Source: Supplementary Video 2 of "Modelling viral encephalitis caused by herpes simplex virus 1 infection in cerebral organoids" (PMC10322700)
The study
The authors grow cerebral organoids from human induced pluripotent stem cells, infect them at 60 days with herpes simplex virus 1 (HSV-1), and examine tissue structure, gene expression and neuronal activity, with and without drug treatment.

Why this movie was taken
It is the infected sample, 2 days post infection, in a comparison with an uninfected organoid (Supplementary Video 1). The virus carries GFP, but the movie is described as showing the calcium dye only. Organoids were plated on coated glass-bottom dishes, where neurons can migrate out and extend neurites, and loaded with CalBryte590 AM, which brightens when intracellular calcium rises. Spinning-disk confocal, single panel, acquired at 5 Hz for 5 min; images were background-subtracted and relative intensity changes computed. The display appears to be a dark red to yellow-white scale, brighter probably meaning a larger change; no colour key, clock or scale bar is visible. The file has about 449 distinct frames, fewer than 5 min at 5 Hz would give, so the time per frame is uncertain.

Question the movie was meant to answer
What spontaneous calcium activity, if any, is present in this infected organoid, where is it, and how do signals at different places relate in time?

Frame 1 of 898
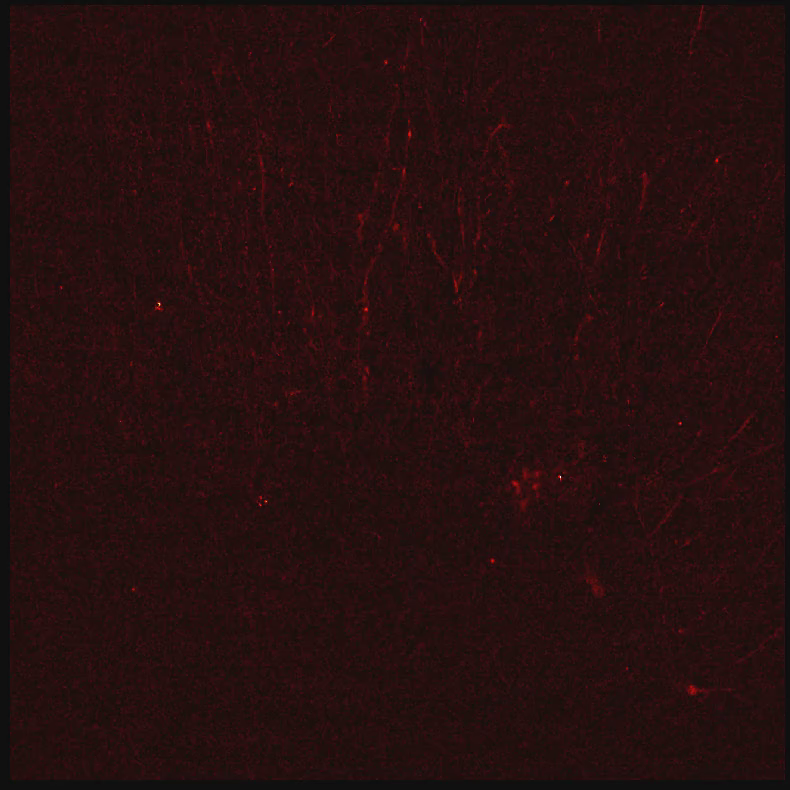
The tissue is the outgrowth of a human cerebral organoid two days after HSV-1 infection: neurons that have probably left the organoid and extended neurites across the coated glass, perhaps with glia or progenitors among them. In healthy neurons, action potentials open voltage-gated calcium channels and synaptic glutamate admits more calcium, so CalBryte590 flashes within a fraction of a second and fades over seconds as pumps clear the ion; synaptic coupling can make many cells flash together. Glia and progenitors typically give slower signals from internal stores. HSV-1 takes over the nucleus and in other work alters excitability and calcium handling, so the recording asks which activity survives, and whether cells still fire together.

At this instant most of the culture sits near baseline. Roughly parallel neurites carry weak, patchy signal, one soma with a single process stands out modestly, and a loose cluster of rounded profiles, perhaps a clump of cells, is slightly raised. No network-wide calcium rise is under way. The few intense specks are smaller than somata and may be debris or shifting particles, since a relative-change image also registers movement. One frame cannot separate quiet from silenced cells; timing will have to.

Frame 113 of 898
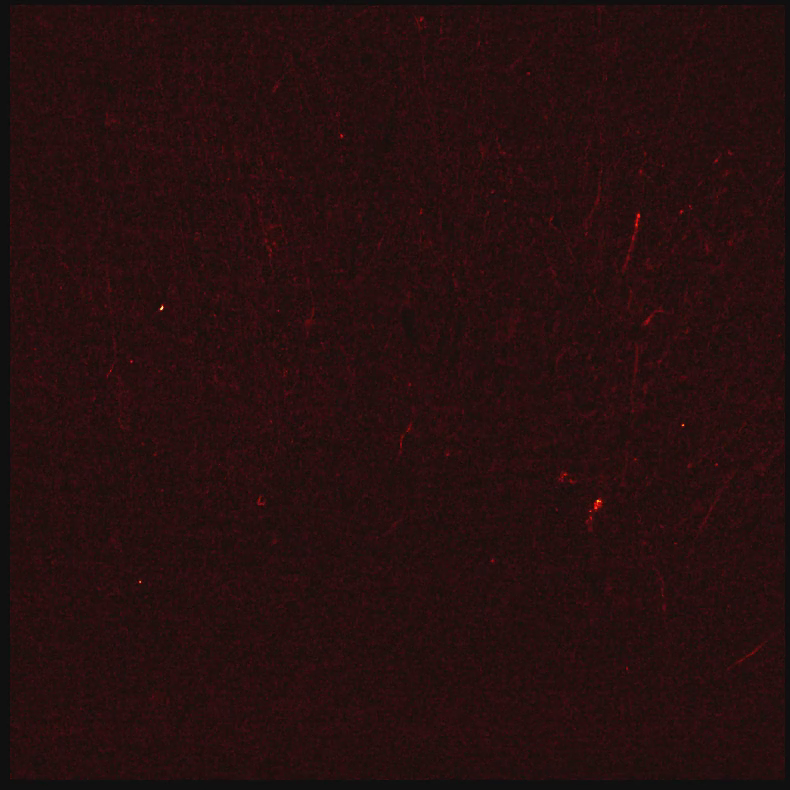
Calcium rises in single neurons and cell bodies at different times, so the infected outgrowth is not silent, but nothing here shows it firing as one network. The strongest event is a long oblique neurite that lights along its length, most intensely at its varicosities, together with an elongated, soma-like profile at its far end. Both fade within a few seconds, as one firing neuron would. Shortly afterwards a different soma with short processes, amid the neurites, flares together with two thin neurites leading to it, then fades as quickly. A beaded neurite rises weakly with the oblique one.

The soma with a single process stays raised at first, then dims to baseline, and the loose cluster settles sooner. Later, a compact cell body near the former cluster brightens over successive views and ends as the strongest cell-sized signal. These drawn-out changes, lasting several seconds at least on either reading of the frame rate, fit store release in glia or progenitors, repeated firing, or failing calcium clearance in an infected cell; the patchy look of the newest one also allows a dying cell. Some persistent, intense specks look like debris.

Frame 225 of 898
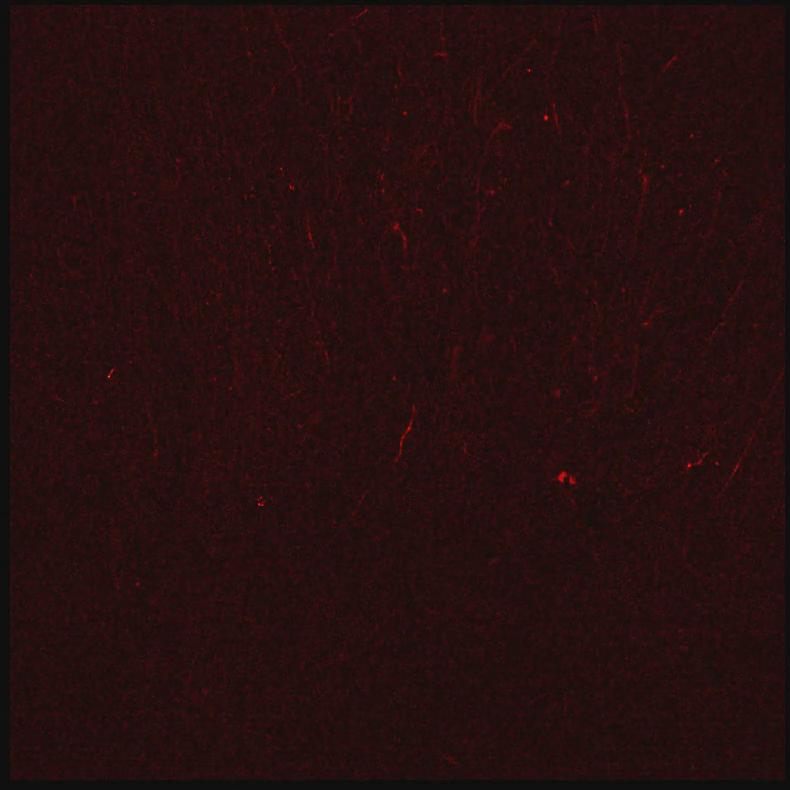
Whole neurites keep lighting along their length, so some processes in this infected culture still raise calcium over long distances, though different ones do so at different times. A beaded neurite flares along its course and later flares again, each time most strongly at the same three varicosities. The oblique neurite fires again with the soma-like profile at its end, a second joint flare that supports one cell. Later a broader, nodular process beyond them rises over several views. This fits action potentials opening calcium channels at varicosities; the beading could be normal boutons or swelling from infection.

The compact cell body fades after staying bright for several views. A compact pair of cell-sized profiles, beside the site of the former loose cluster, switches on and cycles through repeated partial rises and falls, a second or a few seconds apart, to the end. Its rapid recoveries favour burst firing or oscillatory store release over failed clearance. The soma with short processes fires once more with its neurites. Another short, elongated profile brightens over several views near the end. No culture-wide burst appears.

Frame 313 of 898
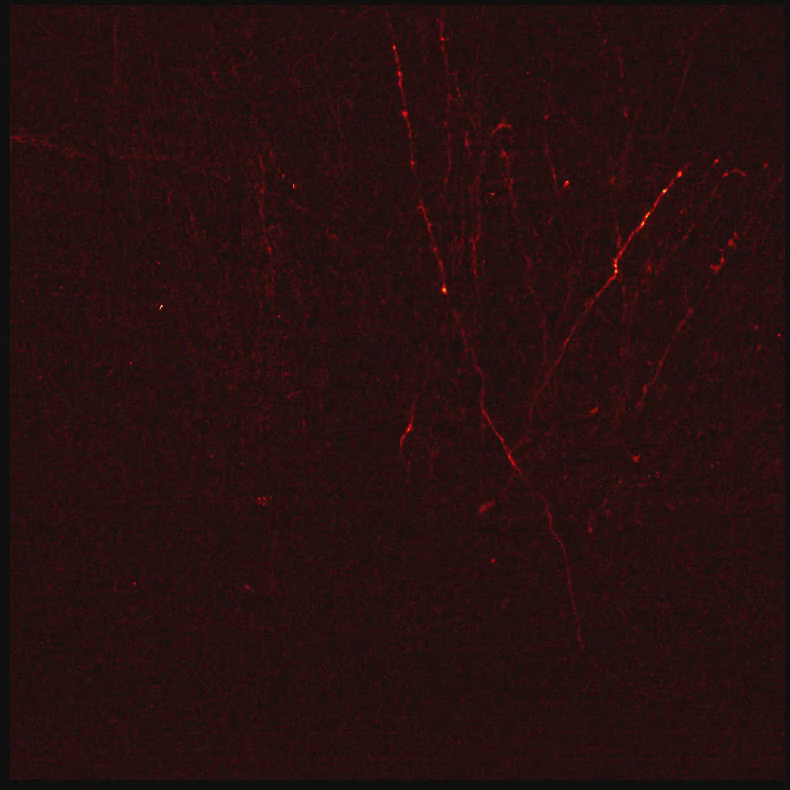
Calcium activity becomes more extensive, and several neurites are now raised together, the closest this infected outgrowth has come to shared activity. The beaded neurite lights across much of the culture, the oblique neurite flares most strongly at its varicosities, and the nodular process, roughly parallel to it, brightens more weakly. Near-simultaneous action potentials would explain this, through common input or axons of connected cells. A chance overlap or slow calcium waves remain possible, and many neighbours stay at baseline, so this is at most partial synchrony.

The nodular process had already risen early in the interval and again later, and the beaded neurite had also flared more weakly. The compact pair rose around both of these earlier periods, dimming between, but is near baseline now, so the pair and the process are not reliably coupled. Its repeated full recovery favours burst firing or oscillatory store release over poor clearance. Elsewhere, a small cell-sized signal lasts a few views, then disappears.

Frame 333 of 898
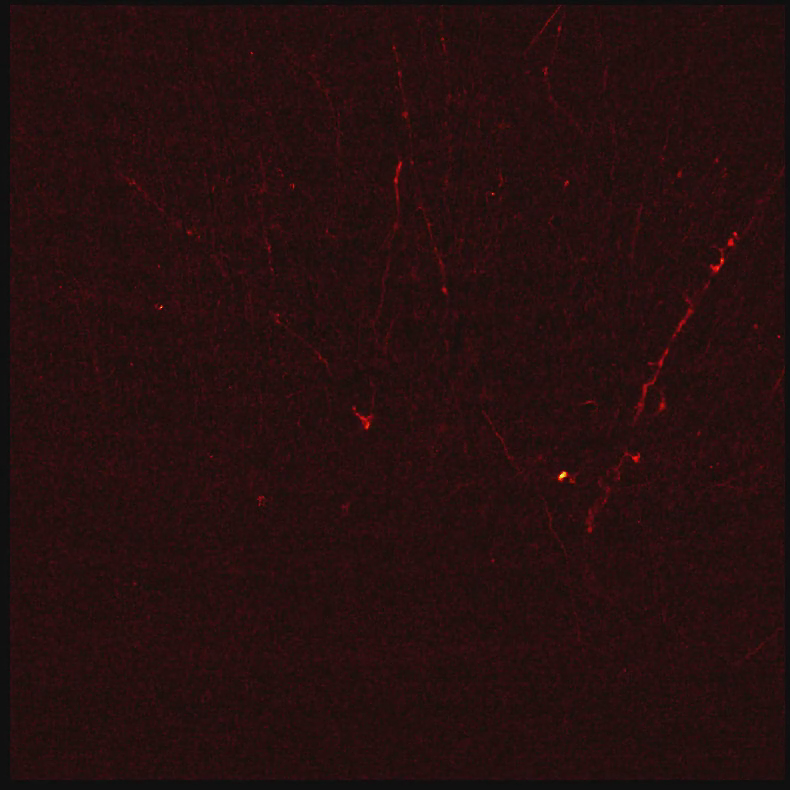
The shared neurite activity breaks up, and the infected culture returns to signals that peak at different times. The beaded neurite fades first; the oblique one stays bright slightly longer, together with the soma-like profile at its end, then both tail off as calcium is cleared. This is another joint flare of that probable neuron. The nodular process instead builds gradually and ends strong. The slow build suggests a spike train summing in the dye or a store-release wave, perhaps in a glial process. The overlap was therefore brief and the three did not peak together, which weakens my case for partial synchrony.

As the neurites fade, the compact pair rises again over several views, one member much more strongly, and only begins to dim at the end; its earlier recoveries make lasting calcium overload unlikely. Just before the end the beaded neurite relights along its length. In the same moments the soma with short processes brightens together with two neurites pointing toward it, as in its earlier flares, probably one neuron firing with calcium entering its cell body and processes.

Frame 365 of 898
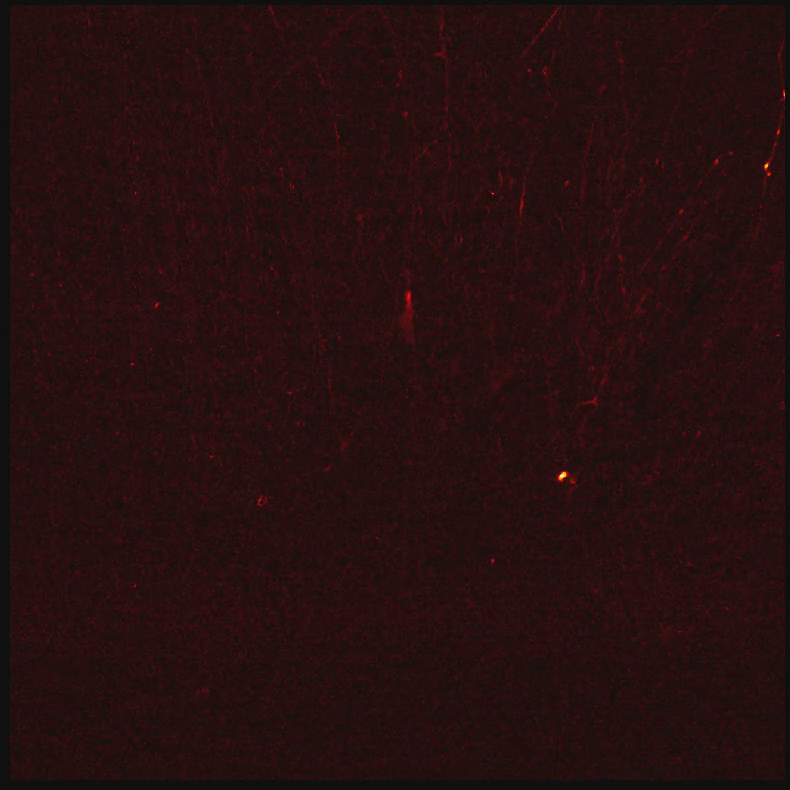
Calcium in this infected outgrowth keeps cycling on and off at separate sites. The nodular process near the compact pair dims, rises again, stays high over several views, then falls to near baseline. Renewed spiking that stops, followed by clearance, would explain this, as would repeated store release.

The pair falls almost to baseline as that process recovers, then both members rise together to a higher peak and begin to fade. This fits bursts or oscillatory store release; their shared rise suggests a coupled pair or parts of one cell. The pair and the process do not peak in step.

The soma with short processes and the neurites pointing to it fade together, consistent with one neuron. Meanwhile an elongated cell brightens at one end and the signal extends into a broad taper over several views, probably slow store release in a glial or progenitor-like cell. A beaded process farther out, at the margin, flares late, without its neighbours.

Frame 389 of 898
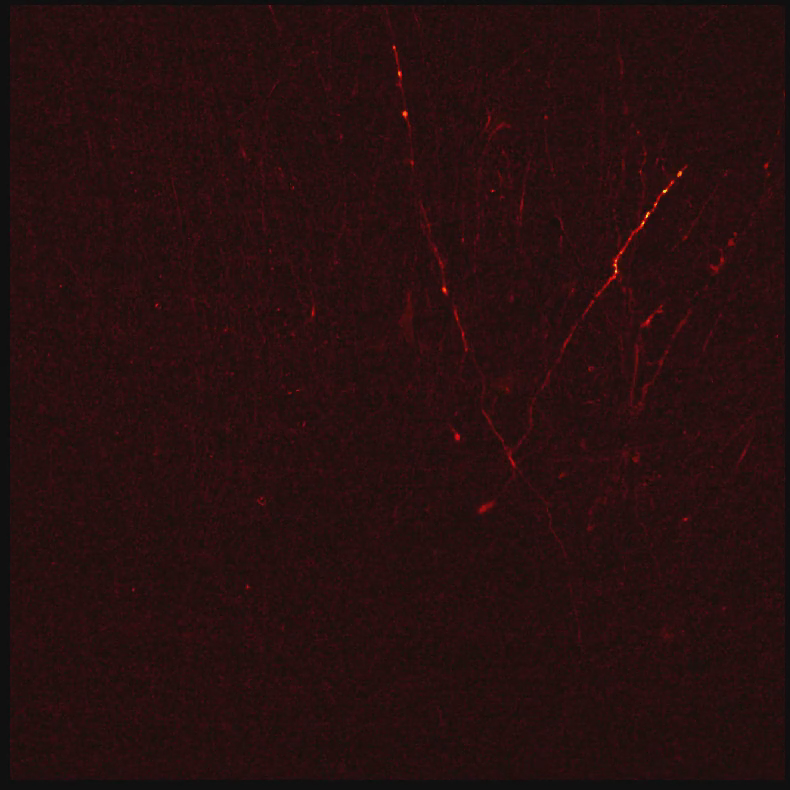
Calcium now enters two long neurites one after the other, so axon-like signalling over long distances persists in this infected outgrowth. In the first, the beaded neurite, short segments brighten before signal spans the process, which stays raised to the end. The second, the oblique neurite, lights abruptly at the end, strongest at its varicosities, which fits action potentials opening calcium channels there. The elongated, soma-like profile beyond their meeting point brightens with the second neurite, as in each of that neurite's earlier flares, so it is very probably its cell body.

The two meet or cross, but the first was lit past that point while the second stayed dark. That argues against two freely conducting branches of one axon, though a branch-point failure could look similar. The short lag, well under a second or two, could reflect synaptic drive or coincidence.

A hooked process flares in just one sampled view, whereas the nodular process rises early and stays raised, suggesting sustained firing or slow store release. The compact pair falls nearly to baseline, and the elongated cell's bright end fades before its broad taper, again favouring slow, reversible calcium release. Most of the culture remains quiet.

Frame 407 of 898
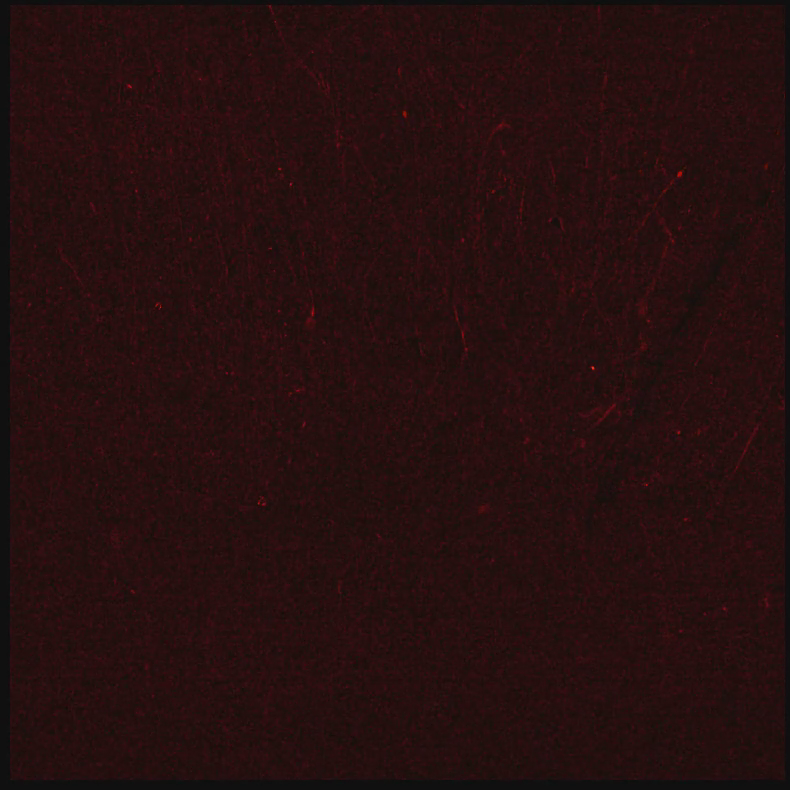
Most of the active cells return to baseline together, leaving the infected outgrowth almost quiet and showing that these processes can still clear calcium. The first long neurite breaks into fading segments soonest. The second holds signal at its varicosities longer, then falls until little but its outermost bead stays raised. Spiking has probably stopped, letting pumps and exchangers remove calcium; slower clearance or local store release could explain the lingering bead.

The soma-like profile stays bright while the second neurite dims, and a faint curved segment runs toward it from the crossing. This supports its being that neurite's cell body, since a soma's larger volume usually clears more slowly.

The nodular process flares again and fades. Beside it, a short stretch of another process lights, then weaker signal extends farther along it as the first stretch dims, possibly a slow store-release wave. The broad dip below baseline that follows lies along the nodular process itself, as it did after that process's previous flare, so it probably reflects a baseline that includes the flares rather than inhibition. The shared lull could be chance.

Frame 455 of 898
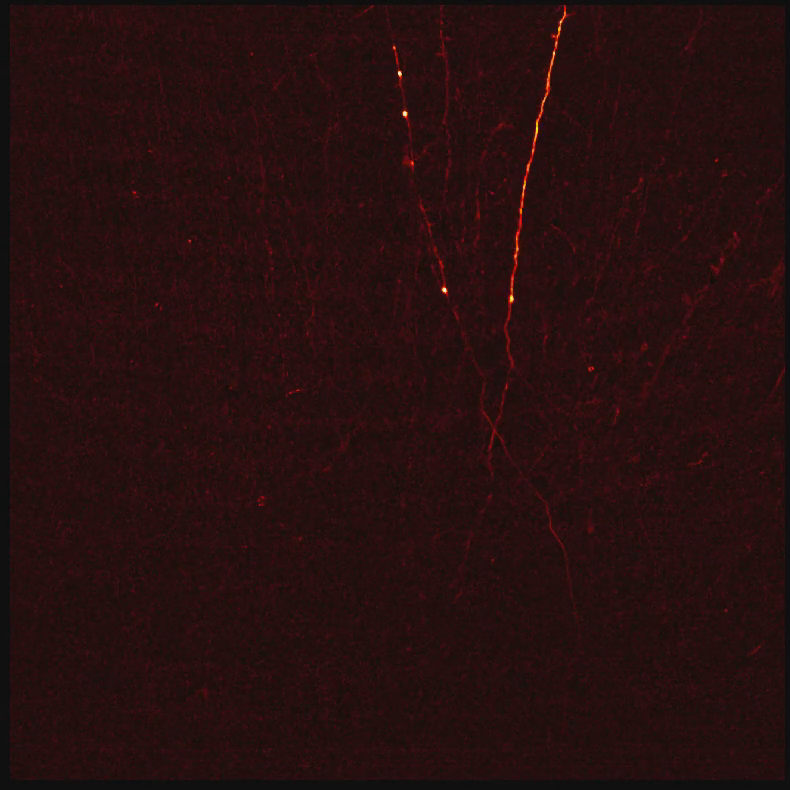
After the lull, calcium sweeps through two long neurites one after the other, so this infected outgrowth still supports axon-like signalling at distance. The first is the beaded neurite again, which goes from a faint trace to lit along its length within one or two frames, too fast to read a direction. Its thin shaft and far end then fade while several varicosities stay intense, as expected if clustered calcium channels admit more there and take longer to clear; infection-swollen beads remain possible. The second is not the oblique neurite, which stays dark, but a long straight one that had shown no clear flare until now. It flares more continuously and most strongly before the crossing, with weak signal beyond it. It was dark while the first was lit past that point, so they are probably separate axons. Their offset allows synaptic drive but equally coincidence.

Earlier, the nodular process rose along the track of its recent dip and faded over several views, more like store release or sustained firing. One speck in the quiet frame lies at a varicosity of the first neurite, so not every speck is debris.

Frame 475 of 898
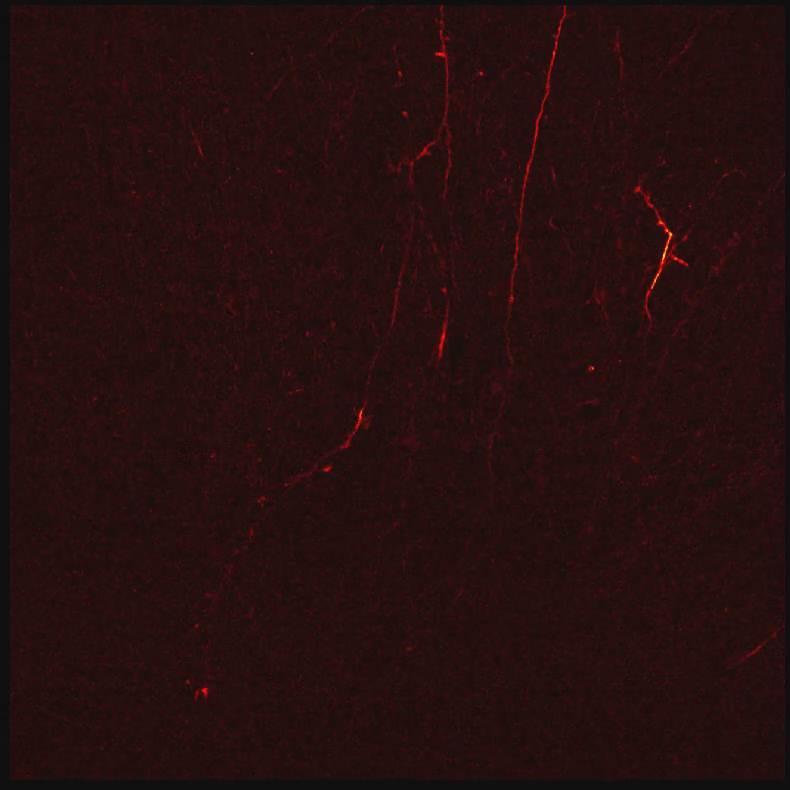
As the two long neurites clear their calcium, activity passes to other cells, so this infected outgrowth keeps firing at staggered times rather than in a network burst. The first neurite's varicosities dim last, and the straight one declines gradually along its length, as expected when spiking stops and pumps catch up.

Early on, the soma with short processes, now a clear forked profile, fires again with a broken oblique line and a thin upright process that both lead to it, then fades. The same three parts lit together in its earlier flares, so they are probably one neuron. In the last view a neurite lights along nearly the same upright course, but continues past that soma along a bend to a bright distal spot, with no comparable rise in the soma; it is probably another axon running beside the cell.

A kinked, branched process instead rises over several views, spreads to its ends and stays high, and a tapered profile near the first neurite's lowest varicosity also builds. Both fit sustained firing or store release, possibly glial. The shared lull looks even more like chance, because these sites rise at different moments.

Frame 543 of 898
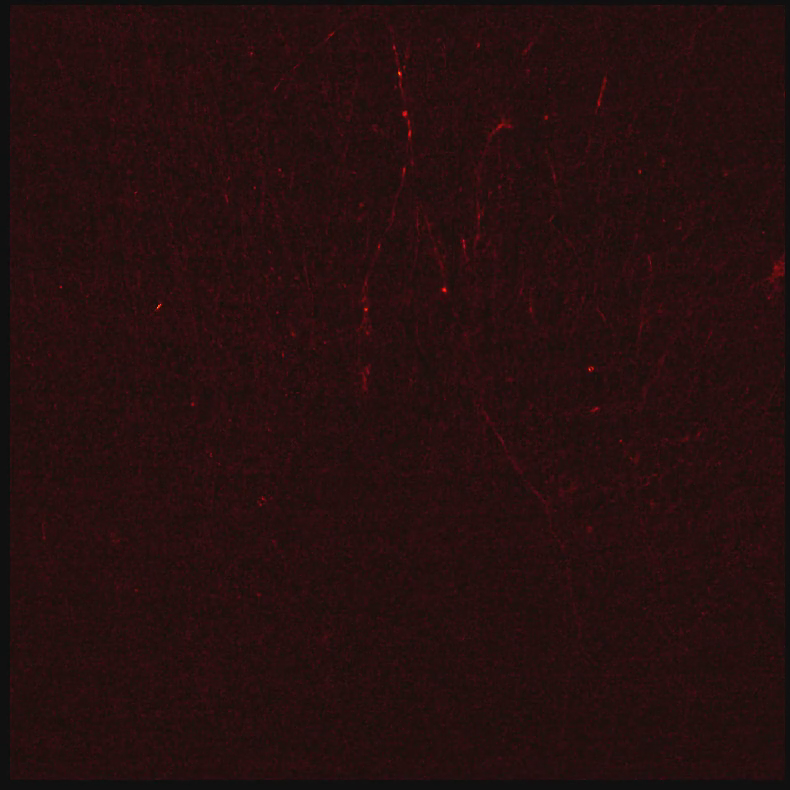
The beaded first neurite fires again, lighting well past the crossing while the second is still fading from its earlier rise. The second gives no renewed flare in the sampled views, so firing in the first does not reliably drive it, which weakens synaptic drive as the reason for their earlier lag. The first neurite's shaft then clears before its varicosities, as before.

The culture lapses into another near-quiet spell, and the kinked process falls quickly, so its raised calcium was reversible. A faint long process and a small branched profile peak during the lull, then fade, while a short neurite segment stays raised for several views.

Lastly, the first neurite's upper beads brighten again, much more weakly. Signal now also follows a second route from them, with little along the original path. This could be an axon branch with uneven conduction, or another axon running alongside. A hooked process and a diffuse, soma-like patch at the margin also rise, still without a network burst.

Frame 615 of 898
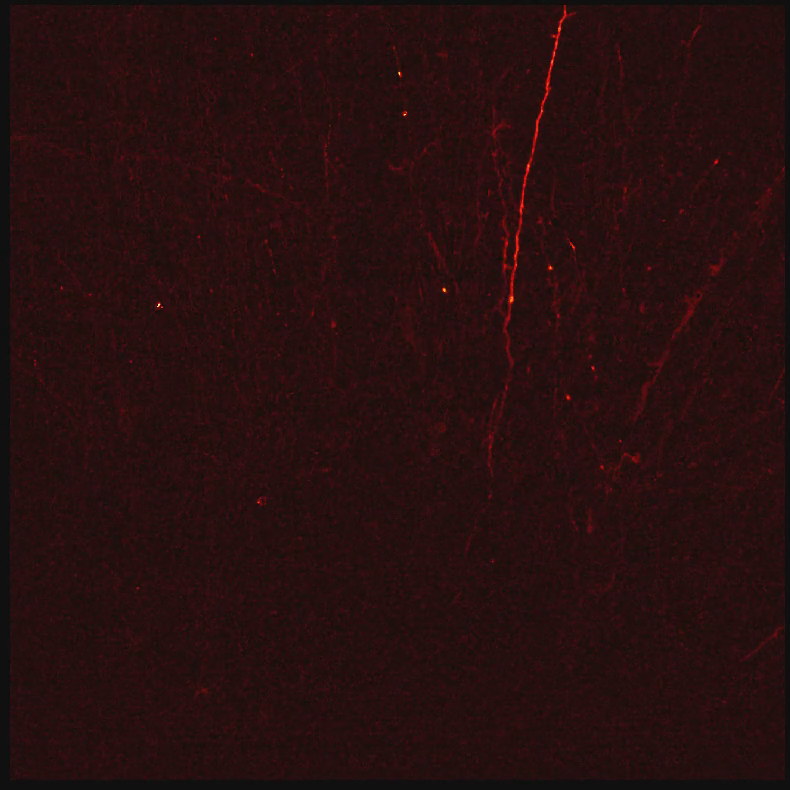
The straight neurite fires twice along the same path, so this infected outgrowth can repeat long-distance calcium signalling after recovery. Its first rise fades over the next views to slightly below baseline, and it relights about as strongly, perhaps 7–22 seconds after the first flare given the uncertain timing. Both times signal weakens beyond the same bright swelling, as expected if calcium entry concentrates at a varicosity or branch point and the process beyond is thinner. The similar size of the two flares suggests similar spike bursts after full recovery.

Between its flares, the oblique beaded neurite lights together with the soma-like profile at its end, then fades, and a neurite at the opposite margin appears briefly. Their joint flare again supports one neuron. A wavy process beside the straight one rises only with the second flare, just after it, so the two are not reliably coupled. The nodular process near the oblique neurite rises intermittently, more like glial store release or a bundle.

The beaded first neurite's shaft clears, yet two of its spots keep flickering, so particles or movement may contribute to signal I credited to varicosities.

